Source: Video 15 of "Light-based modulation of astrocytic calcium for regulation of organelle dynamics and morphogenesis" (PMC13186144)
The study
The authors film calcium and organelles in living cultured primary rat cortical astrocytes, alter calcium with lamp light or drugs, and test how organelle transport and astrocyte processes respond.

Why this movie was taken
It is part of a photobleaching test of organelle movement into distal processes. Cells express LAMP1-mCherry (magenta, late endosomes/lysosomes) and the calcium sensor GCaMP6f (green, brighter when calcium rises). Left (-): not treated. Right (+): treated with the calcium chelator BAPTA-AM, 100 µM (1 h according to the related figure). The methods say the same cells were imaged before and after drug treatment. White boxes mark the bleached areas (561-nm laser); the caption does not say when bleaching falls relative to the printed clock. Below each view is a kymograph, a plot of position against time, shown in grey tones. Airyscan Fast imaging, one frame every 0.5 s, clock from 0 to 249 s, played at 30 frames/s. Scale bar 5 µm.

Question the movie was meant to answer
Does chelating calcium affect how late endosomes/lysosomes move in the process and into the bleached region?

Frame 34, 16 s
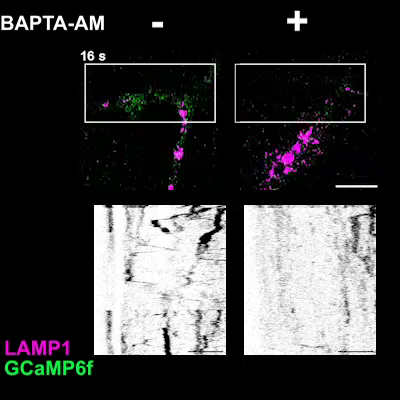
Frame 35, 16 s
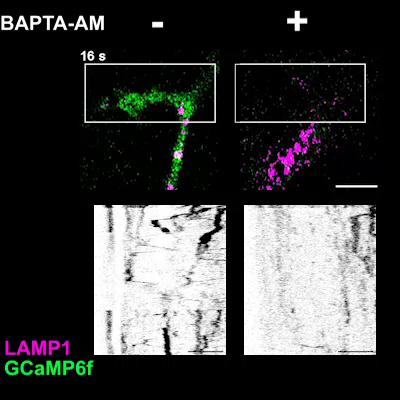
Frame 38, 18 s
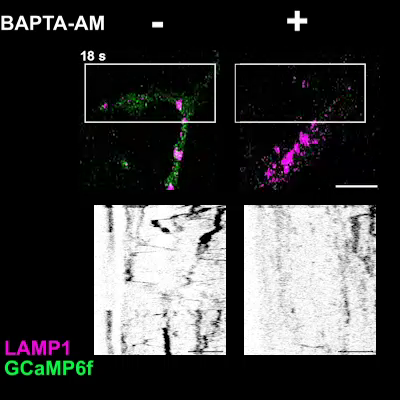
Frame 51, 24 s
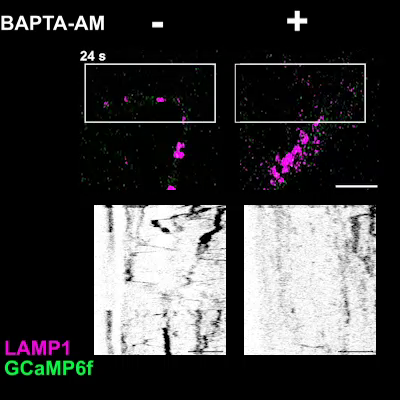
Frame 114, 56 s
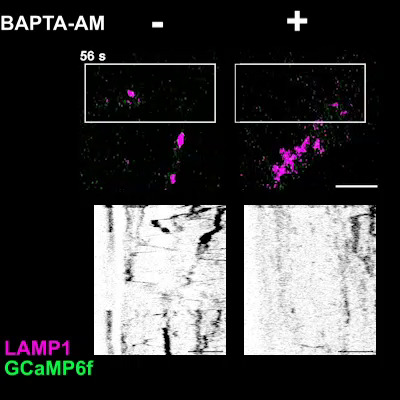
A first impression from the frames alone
Calcium episodes become more frequent during the recording. Seen: GCaMP6f fills the process near 16, 86, 155, 198, 226 and 239 s, so the intervals between grouped episodes fall from about 70 s to 13 s. Inference: release sites may become sensitised, stores may load more with each cycle, or imaging light may accumulate as a stimulus. The study says lamp light can alter calcium, so the control cell may be driven by being imaged. The exact intervals depend on how closely spaced pulses are grouped. Weak mid-movie events (around 102 s) could be under-counted if focus was poorer then. This is one process only.

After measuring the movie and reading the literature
Late calcium pulses cluster in one cell branch
In one untreated astrocyte branch, calcium flashes bunch together late in a four-minute film, but the trend depends on how flashes are grouped and has no consistent direction in the study's other films, so ordinary irregular activity is the likeliest reading and a real speeding-up is not excluded.

First, what could not be tested: no other process of this cell, dark rest, laser dose or unbleached control is available, so the cause is open. The claim rests on one process, 10-14 pulses, six groups and five intervals.

The pulses are real. GCaMP6f rises from about 4 to as much as 75 display units at 13-17, 87-102, 156-166, 199-207, 227 and 240-245 s, while the BAPTA-treated panel stays flat. Most fill shaft, bend and distal arm. The reader's times are right to about 1 s.

Whether they speed up depends on counting. Merging pulses 8-12 s apart gives intervals of 74, 68.5, 43.5, 28 and 12.5 s (nominal p=0.017), and quiet gaps fall from 65 to 9 s. Other windows give p from 0.08 to 0.37. Pulses per half are 4/6, 5/7, 6/8, 4/7 or 3/6, all leaning late, none significant. Three further tests disagree: a circular shift says activity is late (p=0.008), a random-burst simulation gives any strictly falling series in 2.4% of runs, and shuffling bursts and gaps gives p=0.076-0.10.

The focal plane shifts near 174 s: LAMP1 brightens throughout the process while a blob off it dims. Earlier small events may be hidden, but large pulses would remain visible at half gain, so the long gaps are not made by focus.

Other unstimulated panels show no common direction. Video 16 untreated goes quiet after 152 s, Video 16 DMSO clusters late, Video 14 has one event per half or none, and the Video 1 resting cell is flat at 7, 6, 4, 5, 6 events per 50 s. Together they hold 21 and 20 events in the two halves. Against my reading, Video 1 resting also gives falling intervals when merged at 12 s, but not at 6 s. A falling series beside a flat rate suggests that merging helps to create it.

Imaging light is disfavoured, not excluded: doubling 488-nm power left event totals unchanged (Fig. 1H), but trends within a recording were not tested. The paper plots no calcium trace for this process (Fig. 6C) and no interval trend was found in the text searched; Figs 3 and S3 show resting traces of other cells only.

Random, sometimes burst-like spontaneous spiking is established for cultured astrocytes (PMC2917103). My inference is chance clustering of such activity, about 62%; a genuine slow change in this process is about 25%, and imaging light about 8%.

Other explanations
1. Real slow change in this process (recovery, store loading, IP3 or temperature drift), about 25%. For: monotone grouped intervals and quiet gaps, circular shift, Video 16 DMSO, Video 1 at 12 s. Against: window dependence, flat pulse counts, no common direction. Nothing here measures stores, IP3 or temperature.
2. Accumulated imaging light, about 8%. For: the lamp (450/50 nm) raises event counts. Against: doubling 488-nm power left event totals unchanged (n=10, P=0.87, Fig. 1H), though trends inside a recording were not tested; Video 1 resting rate flat under continuous imaging.
3. Delayed effect of the 561-nm bleach (at about 5-5.5 s), about 2%. First pulses follow at 13-16.5 s, but then 65 s of silence; first onsets elsewhere scatter (18, 23, 53, 86 s). The mCherry-filter lamp did nothing (Fig. 1G); a focused bleach was not tested.
4. Focus change as the full cause, about 3%. For: refocus near 174 s. Against: large pulses remain visible at half gain and the 106-154 s gap is empty of them.

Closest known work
PMC2917103 (opened at passages): unstimulated cultured astrocytes, random intervals (SD against mean slope 1, about 20 s recovery), regular, irregular and burst-like cells under the same conditions. Same: cell type and irregular, sometimes bursting spikes. Differs: whole-cell spikes, no process-level shortening; it states no feedback on the interval time scale. PMC12373179 (opened at passages): stimulated HEK293 cells; slow trends within trains recognised and removed; at least 11 spikes required for mean intervals and 15 for SD and correlations, against 10-14 pulses in 6 groups here. PMC13186144 (source, opened): 488-nm dose control on totals. PMC7957061 (search result only): spontaneous fluctuations in thin processes, model. Left as new: only an untested possible shortening of pauses in one process.

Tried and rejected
Green trace with background, magenta and BAPTA controls; five sub-regions; six threshold pairs; seven grouping windows; half-gain detectability; local events in quiet windows (small excess at 42.5 s, none at 106-154 s); focus test on separate LAMP1 regions; same detector and same grouping on other panels; random-burst simulation, circular shift and run-shuffle, which disagree (2.4%, p=0.008, p=0.076-0.10). The detector does see the lamp response in Video 1 (18, 11, 5, 3, 4 per 50 s). Frozen tails in Videos 17 and 18 excluded. Literature searches gave no closer paper on trends during imaging.

